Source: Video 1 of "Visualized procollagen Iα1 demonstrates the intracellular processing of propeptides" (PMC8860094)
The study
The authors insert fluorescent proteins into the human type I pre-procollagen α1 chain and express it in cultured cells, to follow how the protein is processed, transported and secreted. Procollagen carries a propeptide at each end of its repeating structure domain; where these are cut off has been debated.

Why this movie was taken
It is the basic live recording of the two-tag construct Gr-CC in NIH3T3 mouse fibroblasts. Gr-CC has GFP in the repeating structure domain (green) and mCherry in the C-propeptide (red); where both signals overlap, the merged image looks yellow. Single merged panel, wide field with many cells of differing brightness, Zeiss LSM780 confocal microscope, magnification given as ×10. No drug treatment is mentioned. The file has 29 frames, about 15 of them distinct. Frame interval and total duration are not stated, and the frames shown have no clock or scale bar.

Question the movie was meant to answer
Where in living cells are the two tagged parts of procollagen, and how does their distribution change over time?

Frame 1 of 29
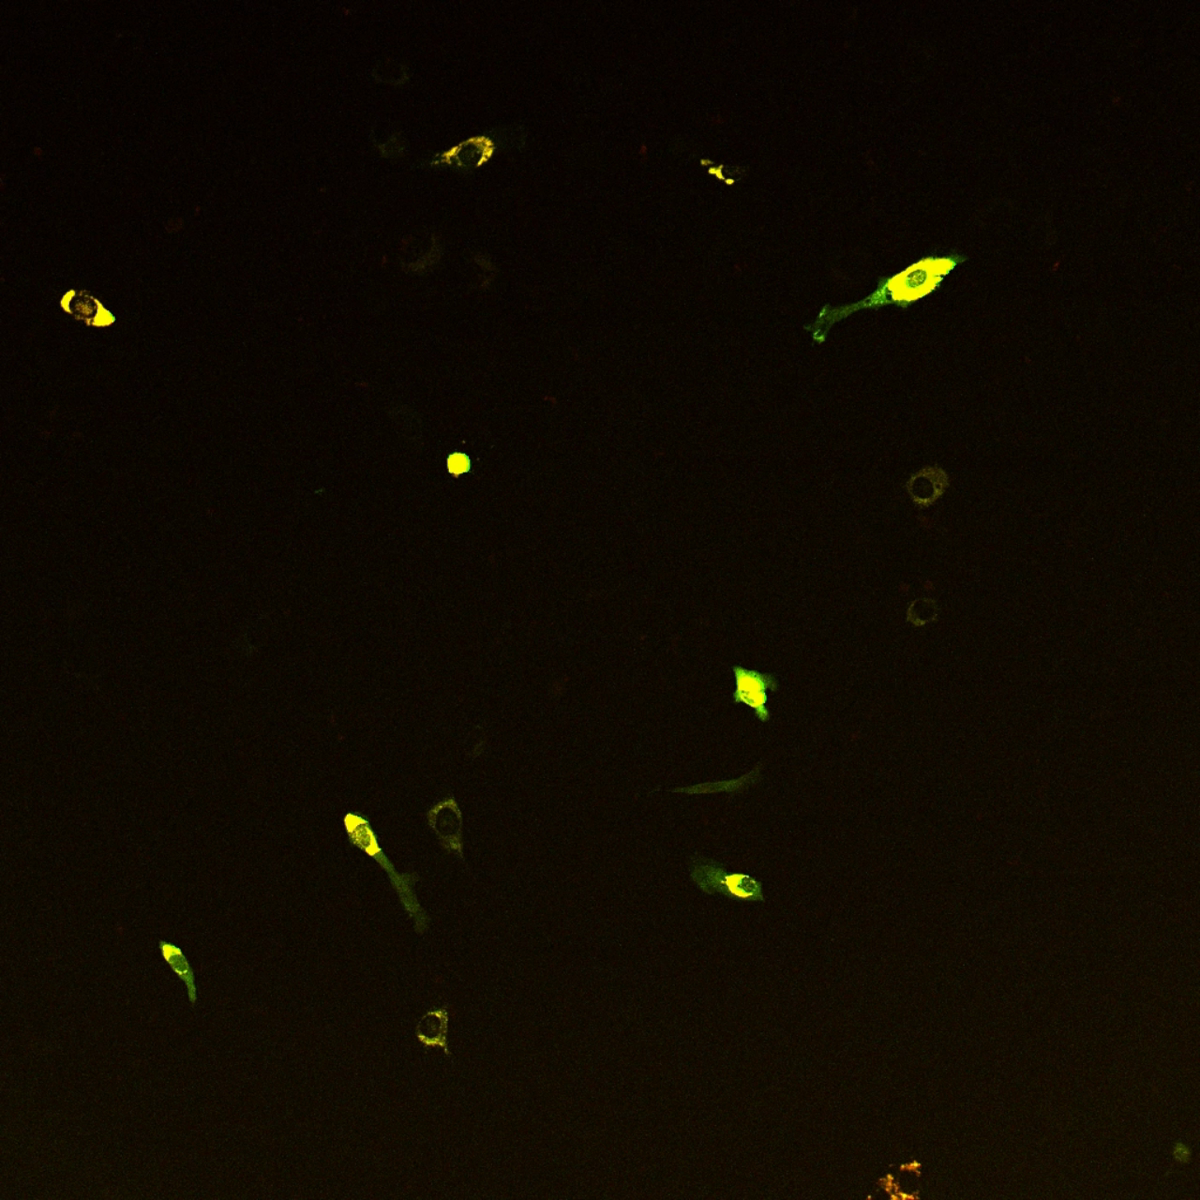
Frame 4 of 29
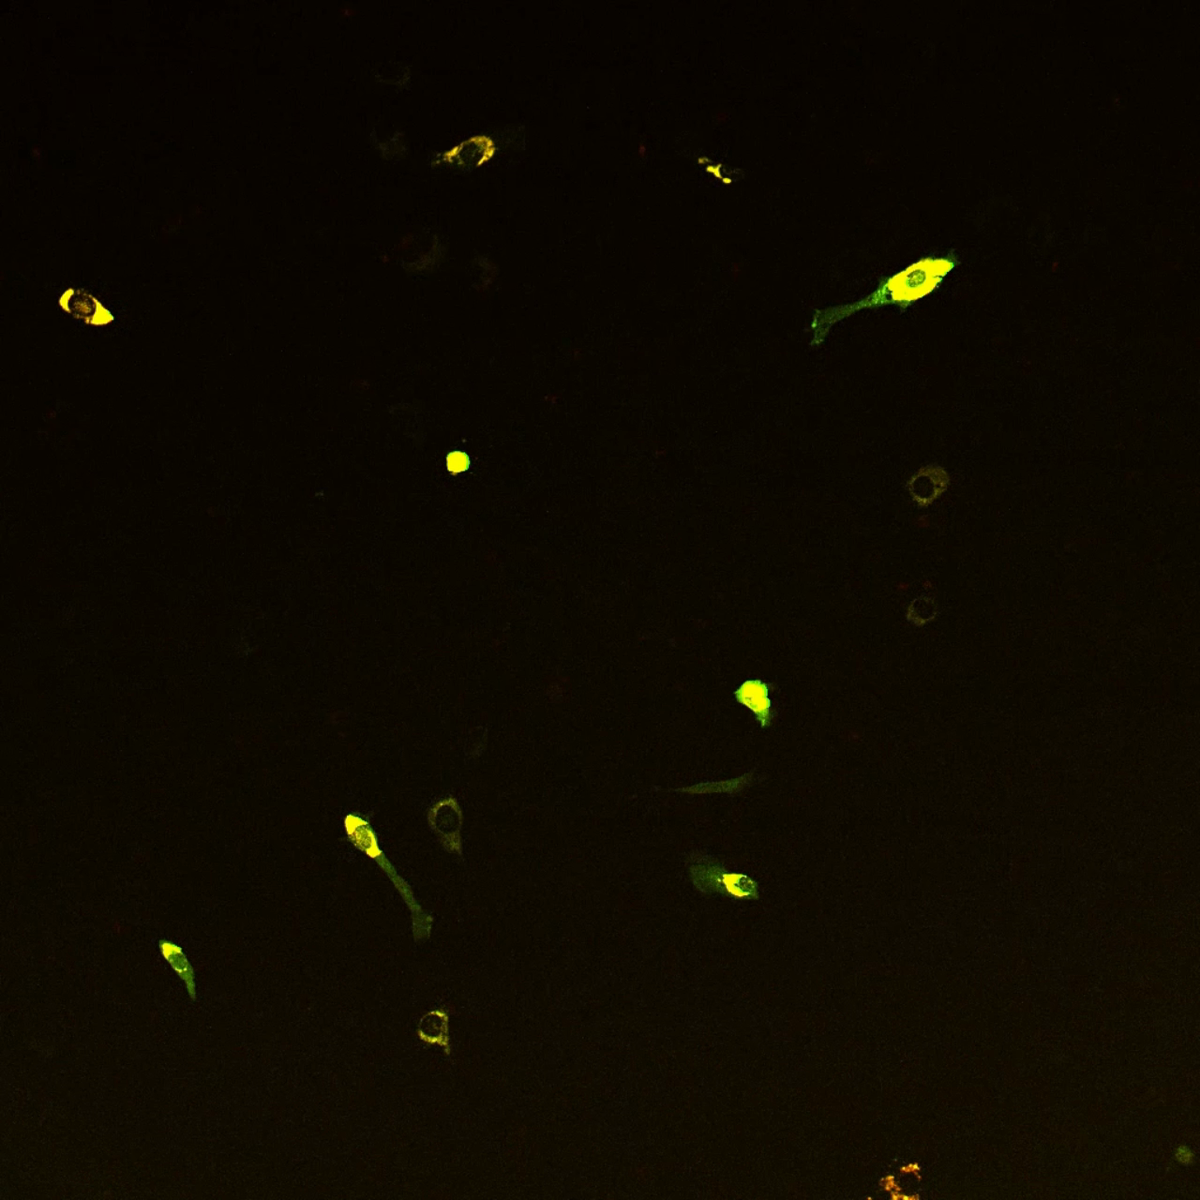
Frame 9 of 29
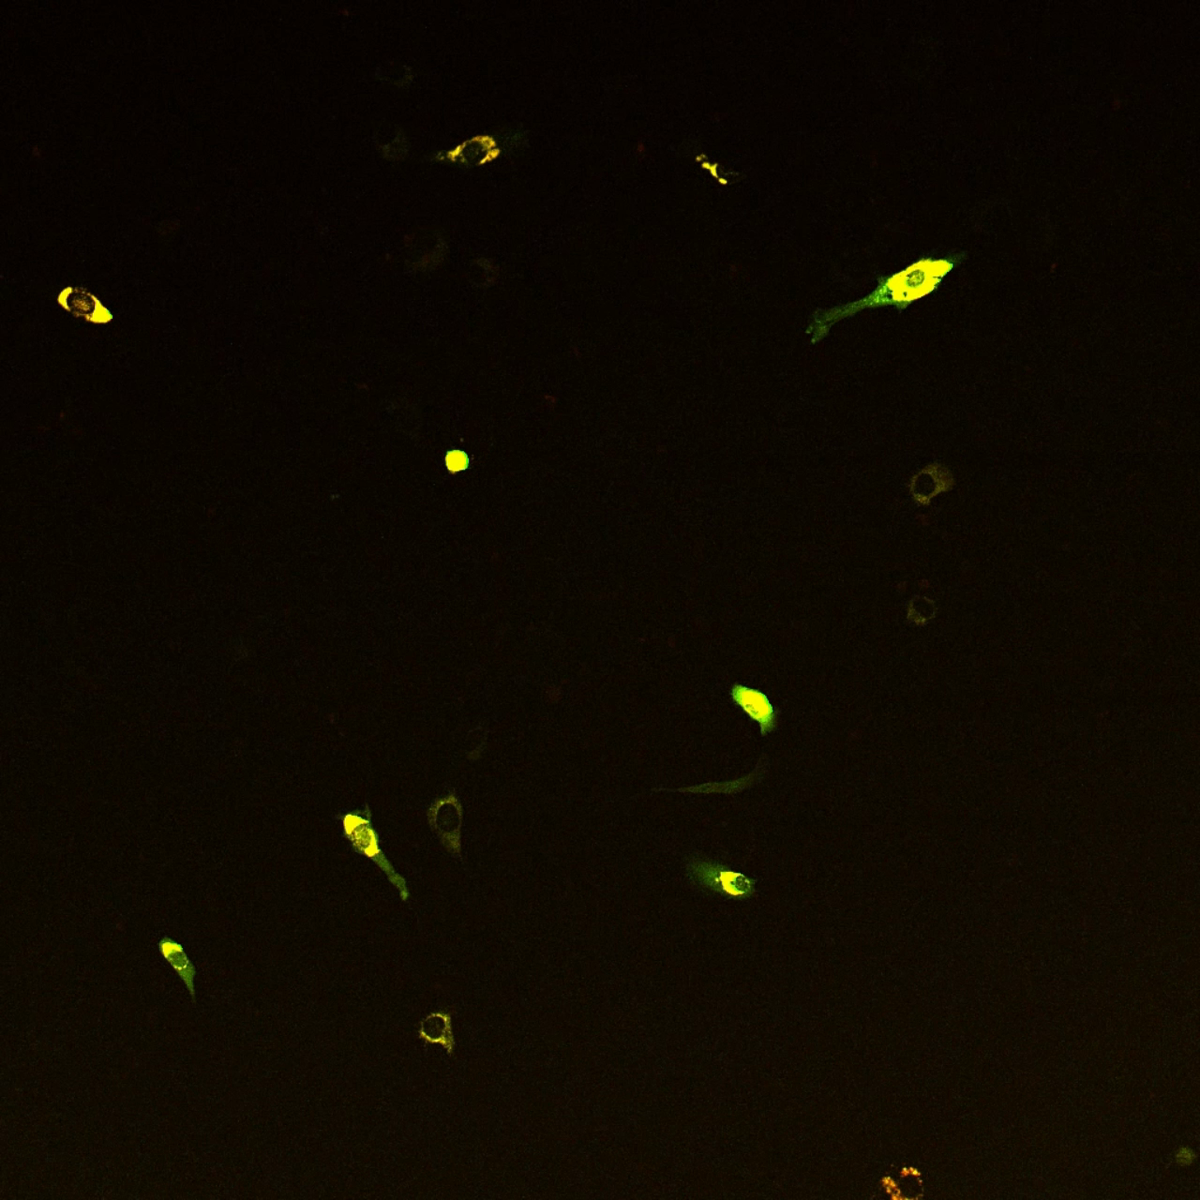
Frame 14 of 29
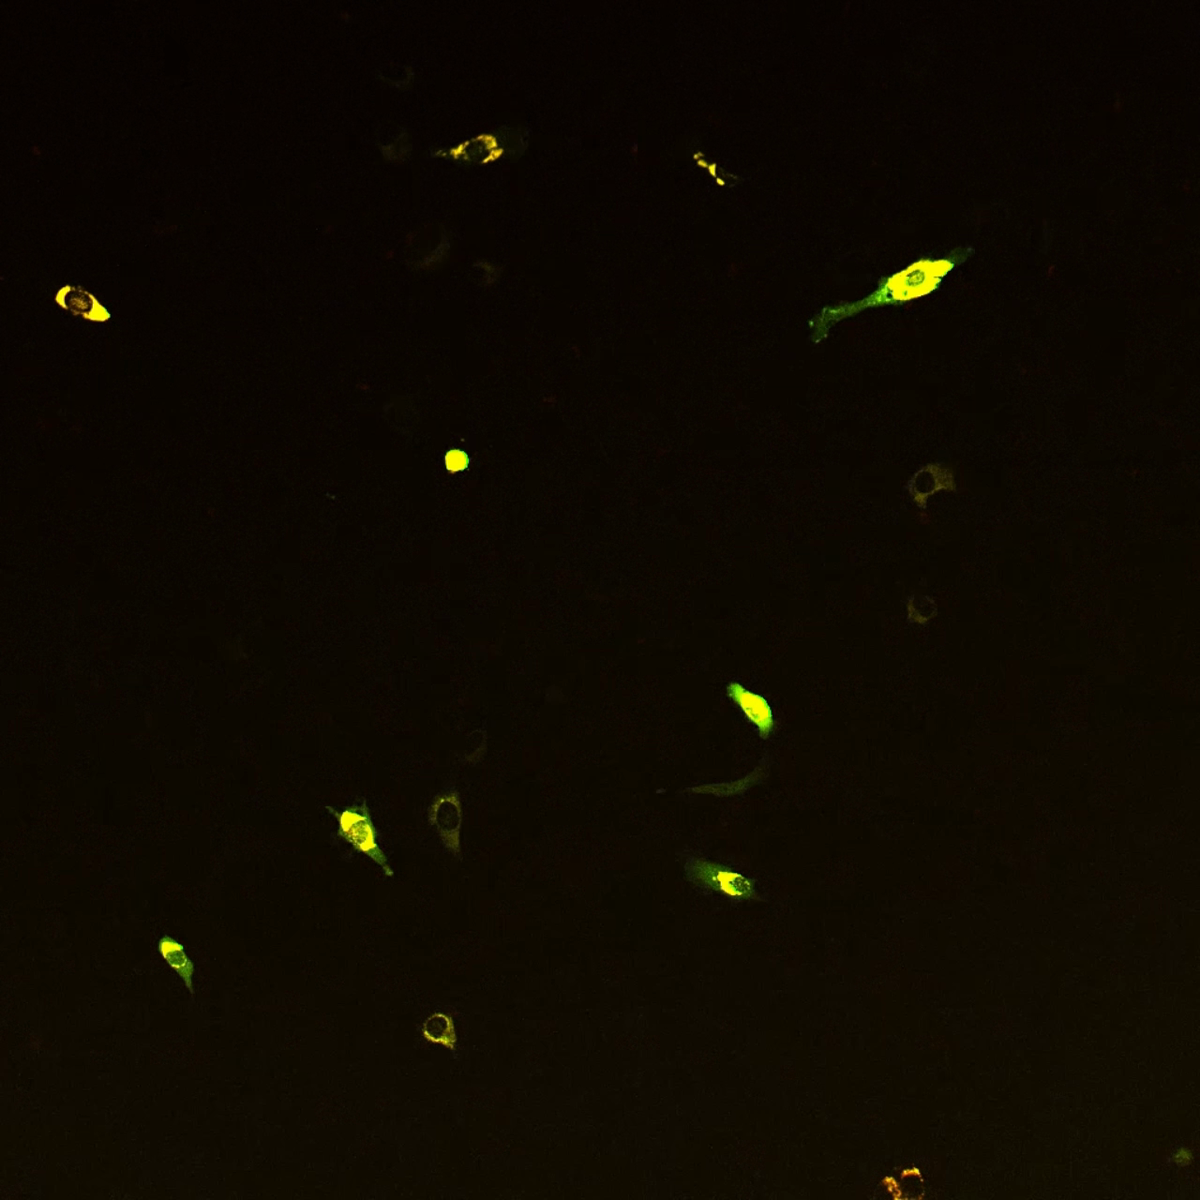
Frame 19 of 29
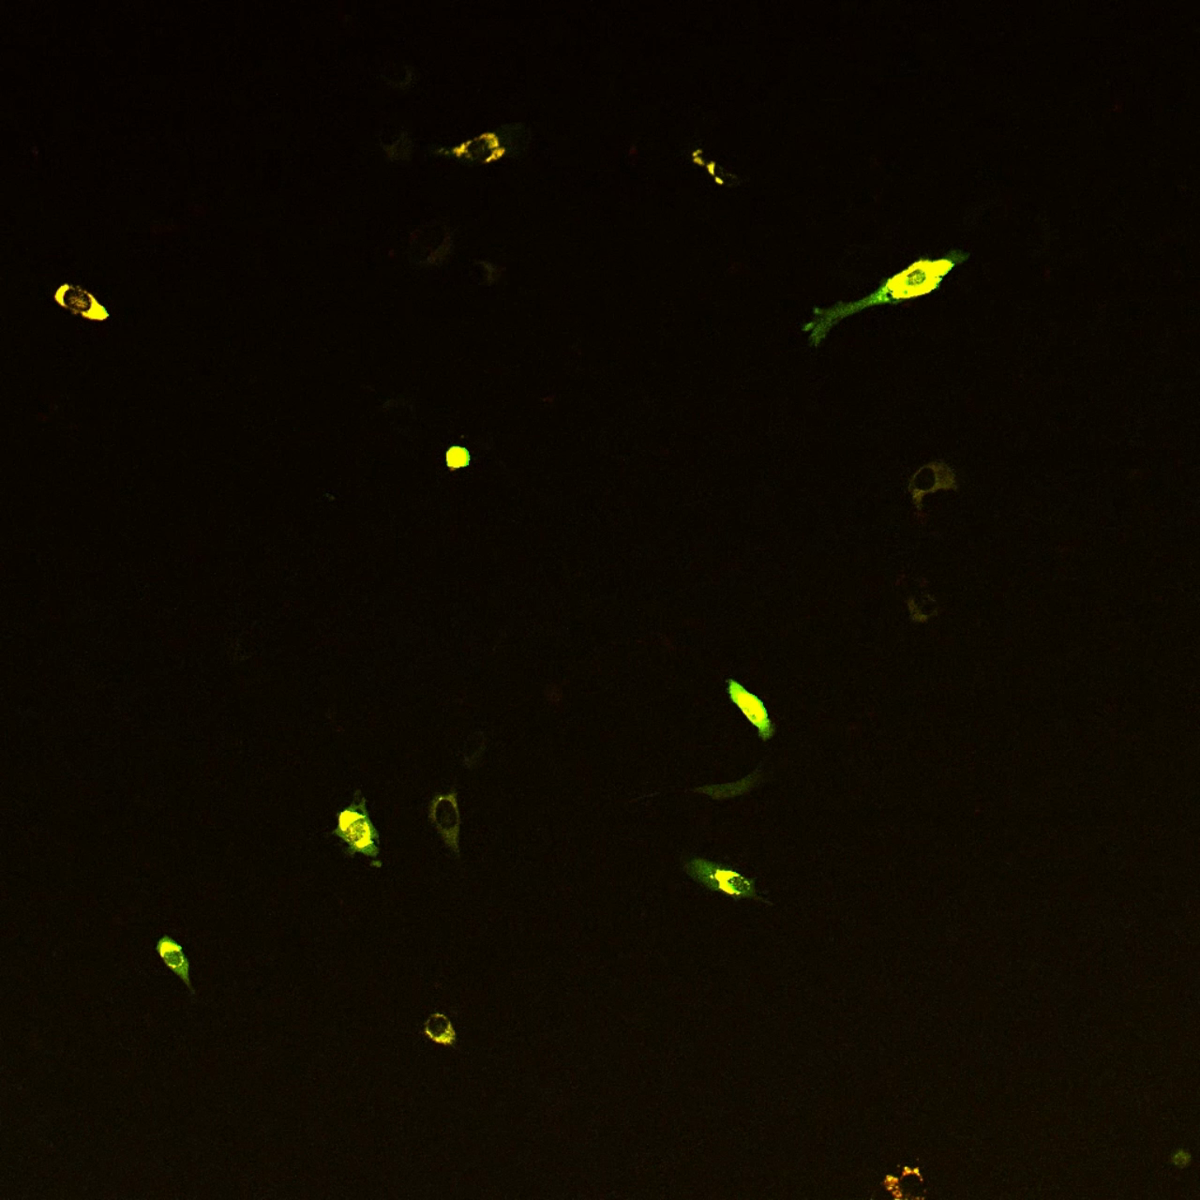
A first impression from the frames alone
GFP-rich, mCherry-poor signal fills old tails and newly made protrusions, while both tags overlap around the nucleus. Seen: the tags overlap around nuclei, but GFP predominates in long tails and also in new spikes and fans (frames 9-29). The signal retracts with the processes and leaves no visible trail. Established: intact Gr-CC carries both tags, so a lasting GFP excess needs tag separation, selective loss or quenching of mCherry, or unequal maturation or detection. Inference: cleaved repeat domain inside the cells is possible. The smooth filling of each new protrusion fits a mobile soluble GFP fragment at least as well as vesicular collagen.

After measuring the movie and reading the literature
Green collagen tag dominates some cells' extensions
In 5 of 8 brightly labelled mouse fibroblasts the green tag on the collagen body outweighs the red tag on its tail end in the cell edges and extensions, which the paper already reports and measures; why this happens was not tested here.

The tests that would settle cause (colour swap, FRAP, raw unsaturated channels, cleavage-resistant construct imaged live) cannot be run on these files. What follows is seen unless marked as inferred.

Fibroblasts making Gr-CC carry GFP in the body of the collagen chain and mCherry in its C-propeptide. The green excess is real in 5 of 8 strong expressers, with edge red-to-green ratios of 0.36-0.50; two others are 0.96 and 1.29 and one is unreadable. A weak spindle cell is green too. Within cells, the edge is greener than the bright unsaturated cytoplasm in 3 of 3 strong green cells measured and in none of 4 other cells. Ratios hold over the movie, and one newly made extension was measured, at 0.39. At the same green brightness a weak neighbour is about twice as red, though that is one cell and cells vary. Across all objects in the field there is no trend.

Three details need correction. Yellow around strong nuclei is clipped in both channels. A bead pair, ratio 0.55-0.61, stays apart from the retracting tailed cell in frames 16-26, so there is a remnant. The large cell's tip carries bright patches, so filling is not always smooth.

The main finding is the paper's own. Its text describes it for Video 1 and Fig 3A enlarges the same cell. Fig S8 plots near-equal tags around the nucleus and about 1.7 times more GFP than mCherry in pseudopodia of one cell. Reviewers raised saturation; the authors accepted it deliberately. The GN-CC movie has green extensions by eye, but its object-wide test is close to chance. The 5H movie shows little difference, but cell line and settings differ. Separation of the tags by intracellular C-propeptide cleavage fits, and rests on the paper's blots (inference); tag-dependent detection or truncated chains remain open, because neither construct swaps the colours.

The reader's added idea, soluble GFP fragment, is weak. Nuclear and peripheral ratios match in 1 of 4 strong green cells, are intermediate in 1 and disagree in 2. Out-of-focus glow could light a nucleus, and the GFP blot has no clear construct-specific band at free-GFP size.

Verdict: green-rich edges in 5 of 8 strong cells, already reported and plotted; mechanism untested here. Several figures, including 1B, 2A, S7 and S9, were known only by caption.

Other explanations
1. Soluble nucleocytoplasmic GFP fragment as a substantial share of the green fill (about 20%). Four strong green cells examined: 1 of 4 matches (bottom-left, nucleus 0.51, periphery 0.53, bright cytoplasm 0.68); 1 of 4 intermediate (clump, automatic 0.45 against 0.35 periphery and 0.71 bright; by hand 0.52-0.54 against 0.35-0.39); 2 of 4 against (large 0.71 against 0.44; tailed 0.83 against 0.52-0.55). Weak cells' nuclei are dark (G 5-12), but out-of-focus glow from saturated cytoplasm could light strong nuclei. Also against: no clear Gr-CC-specific GFP band near 28 kD, as bands near 30 kD are in mock (Fig 4E).
2. Saturation alone (about 10%). It hides the perinuclear ratio but does not account for unsaturated processes.
3. Maturation, quenching, mCherry persisting in lysosomes, or chains truncated before mCherry (about 25% as main cause). Cells differ widely in ratio. GN-CC keeps GFP upstream and mCherry at the C-propeptide, so its green pseudopodia (Fig S10) do not exclude this.
4. Bleed-through of GFP into red: would hide, not create, a green excess (inference; no control found).
Causes can coexist.

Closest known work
PMC8860094 (opened, source): same construct, field and observation, with quantification of another cell; nothing about the main finding is left as new. Left over are only a nuclear signal that is mixed (1 of 4 matches) and one bead remnant. PMC8103548 (opened in passages): intracellular N-propeptide cleavage of GFP-tagged pro-alpha1(I) in RPE1 cells; one tag on procollagen, N-terminal cleavage, blots. PMC11864615 and PMC5802385 (not opened): tandem reporters and GFP/mCherry maturation. PMC11930776 and PMC10511052 (not opened): GFP-tagged procollagens X and IV.

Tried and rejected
Display nonlinearity as sole cause: disfavoured. Bleaching: stable ratios. Population-wide dim-versus-bright effect: not found in main, V4 or V5. First ROIs for several cells were misplaced and gave no pixels; segmentation replaced them. The clump and weak-ring panels in the R-versus-G plot included a wrong clump box, ignored. Nucleus finder worked in all 12 frames for 2 of 7 cells and in 2-5 frames for the rest. V6 and V8 not opened (five-movie limit).

